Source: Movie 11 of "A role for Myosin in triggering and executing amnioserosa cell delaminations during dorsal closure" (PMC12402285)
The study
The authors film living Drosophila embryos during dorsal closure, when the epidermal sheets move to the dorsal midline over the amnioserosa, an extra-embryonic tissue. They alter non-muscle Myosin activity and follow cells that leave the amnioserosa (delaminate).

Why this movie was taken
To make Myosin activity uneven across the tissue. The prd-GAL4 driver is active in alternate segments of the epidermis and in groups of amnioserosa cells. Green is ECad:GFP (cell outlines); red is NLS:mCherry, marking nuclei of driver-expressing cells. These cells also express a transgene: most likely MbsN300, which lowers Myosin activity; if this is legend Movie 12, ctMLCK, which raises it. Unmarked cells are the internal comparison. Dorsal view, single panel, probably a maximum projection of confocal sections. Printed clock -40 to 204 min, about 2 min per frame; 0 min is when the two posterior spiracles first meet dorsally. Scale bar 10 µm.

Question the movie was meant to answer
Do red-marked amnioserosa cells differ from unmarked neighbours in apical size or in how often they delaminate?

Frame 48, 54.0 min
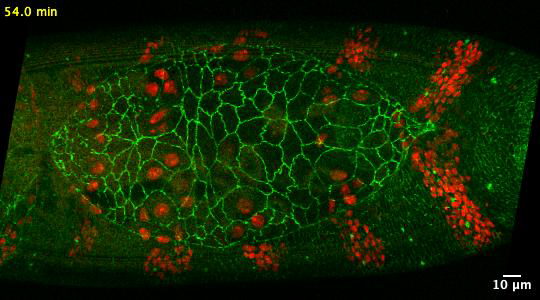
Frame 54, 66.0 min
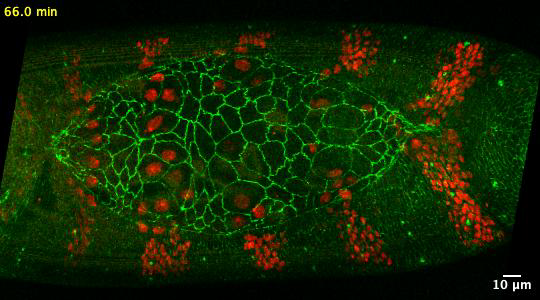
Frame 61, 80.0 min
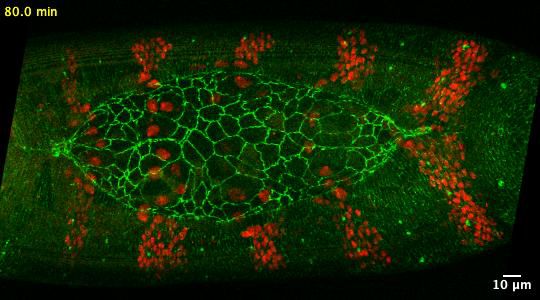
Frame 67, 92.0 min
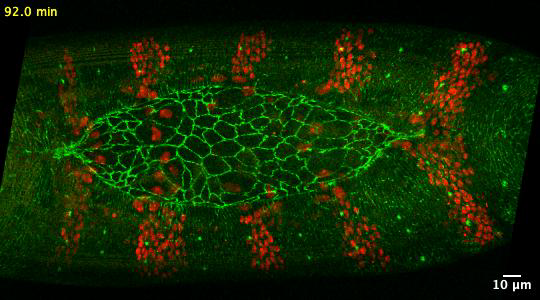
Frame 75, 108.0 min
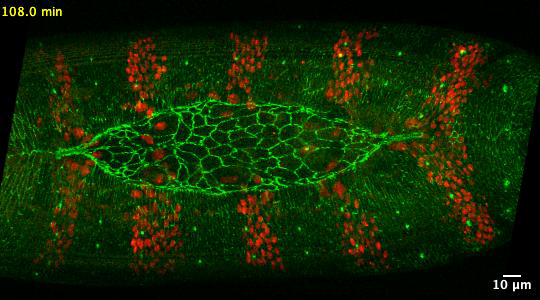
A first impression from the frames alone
Unmarked cells in front of the second marked band are far more compact than those behind it. Seen: by 64-84 min unmarked cells between the bands form clusters of very small polygons, while many unmarked cells behind the second band are still broad, some approaching the size of marked cells. Inference: the marked-to-unmarked size contrast depends on which side is sampled. Cells sandwiched between two weak bands may contract more because their neighbours yield, a non-autonomous effect. Alternatively, proximity to the anterior canthus makes them small. This bears directly on the pooled ratio given in my notes.

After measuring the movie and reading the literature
Front cells between weak bands are smaller
In one fly embryo with bands of weakened cells, normal cells between the first two bands end up about half the size of normal cells well behind them; one control embryo shows a milder difference, and whether the weak bands cause the excess is not settled.

What cannot be tested comes first: there is one embryo per genotype, no second MbsN300 mosaic, and a control whose first marked band is sparse. The cause is therefore open.

What is seen: normal (unmarked) amnioserosa cells between the two front marked bands are much smaller than those well behind the second band. I outlined cells on single frames and checked the outlines by eye. Far cells have the larger mean in 10 of 10 frames from 50 to 98 min, by 1.8 to 2.0 times on average; at 84 min, 46 µm² (18 cells) against 89 (33 cells). The row directly behind the band is intermediate.

The movie matches Fig. 4B, MbsN300. The driver control, MOESM11, differs in the same direction in 9 or 10 of 10 frames, by 1.3 to 1.4, though no single frame tested was significant. Part of the pattern is probably ordinary: the authors place most delaminations in the anterior half.

Is the excess caused by the weak bands? The answer depends on matching, as this embryo closes slowly. At equal tissue height, between-band cells are 26-37% smaller than in control in 3 of 3 comparisons, while far cells agree in 2 of 3. At equal clock time, between-band cells match control in 3 of 4, and the far cells are late. Early, the between-band cells are near control size, though 12-16% smaller around 0-8 min.

The mosaic Rab5DN embryo, with two dense bands of enlarged cells, has a ratio of 1.2-1.7 or 1.55-2.3 by setting. Its between-band cells are smaller than control by height and by clock, so delay does not explain them. This counts against my reading, but their early size was not measured.

Contact counts against a simple neighbour effect. In this movie, between-band cells touching a marked cell are larger than those that do not in 7 of 7 frames. Large cells touch more neighbours, so the test is weak; control goes the other way in 5 of 6 and Rab5DN is mixed. Rosettes in the zone account for some tiny polygons (not counted). The ctMLCK embryo has too few cells.

I lean, at about even odds, to a regional pattern exaggerated by delay behind the band; a neighbour effect stays possible. The paper's Fig. S6 legend pools unmarked cells at 0 min. In this embryo, after 50 min, a marked-to-unmarked size ratio would depend on which unmarked cells are sampled.

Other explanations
1. Neighbour effect: normal cells contract more beside weak bands, about 30%. FOR: 26-37% smaller than control at equal tissue height, and the row behind band 2 also smaller (65-74 versus 99; 51-54 versus 73-79), though equal by clock (78-86 at 64 min versus 73-79 at 66); Rab5DN smaller by height and clock, but its early size was not measured. AGAINST: clock matching here; contact with a marked cell does not predict small size: between the bands, touching cells are larger in 7 of 7 frames; behind, cells touching isolated marked cells are larger in 6 of 6; cells touching band 2 are smaller in only 2 of 7 (2-4 cells each). This test is weak: large cells touch more neighbours, and control shows the same isolated-cell excess (5 of 6). Control between-band cells go the other way (touching smaller in 5 of 6), and Rab5DN is mixed (band-2 contact smaller in 4 of 6; between larger in 4 of 6; isolated larger in 3 of 6).

2. Nearness to the anterior canthus alone, about 12%. FOR: control gradient. AGAINST: the control zone lies nearer its canthus (about 30-65 versus 45-80 px, read by eye) yet its cells are larger at equal height.

3. Segmentation or haze, or embryo-specific anatomy such as more cells in the zone (15-20 here versus 11-14 in control, stricter), about 8%. Direction holds at both settings.

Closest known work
Nearest opened: PMC12402285 (source): marked MbsN300 and Rab5DN cells larger, anterior bias of delamination and caspase. Left as new: splitting unmarked cells by position after 0 min.

PMC3997421 (opened in passages): MbsN300 and ctMLCK across the whole amnioserosa; uniform, so no neighbour test.

PMC7895924 (opened in passages): mosaic Vangl2 loss in mouse neural tube makes normal neighbours constrict less; non-autonomous, opposite sign, other tissue.

PMC6291457 (opened in passages): Rab5DN in the amnioserosa impairs junction shortening; no mosaic neighbour result seen.

PMC4656187 (opened in passages): amnioserosa mechanics; no front-back size result found.

PMC9148979, PMC3174941, PMC10775355: abstracts in search lists only.

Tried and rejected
Could not be run: repeat MbsN300 embryos, band-position variation, a control with two dense bands, cell tracking, a delamination count. Three-frame averaging fragmented cells and gave control ratios below 1 in many frames; dropped. The first zone run gave a reversal in hazy frame 21 (medians 0.41); replaced by a 15 µm² floor and two merging settings. The contact test came out against a simple neighbour effect but is biased by cell size. MOESM1 and MOESM7 not segmented. Zones, outlines and tissue height are hand-set, and cells at the leading edge were excluded.

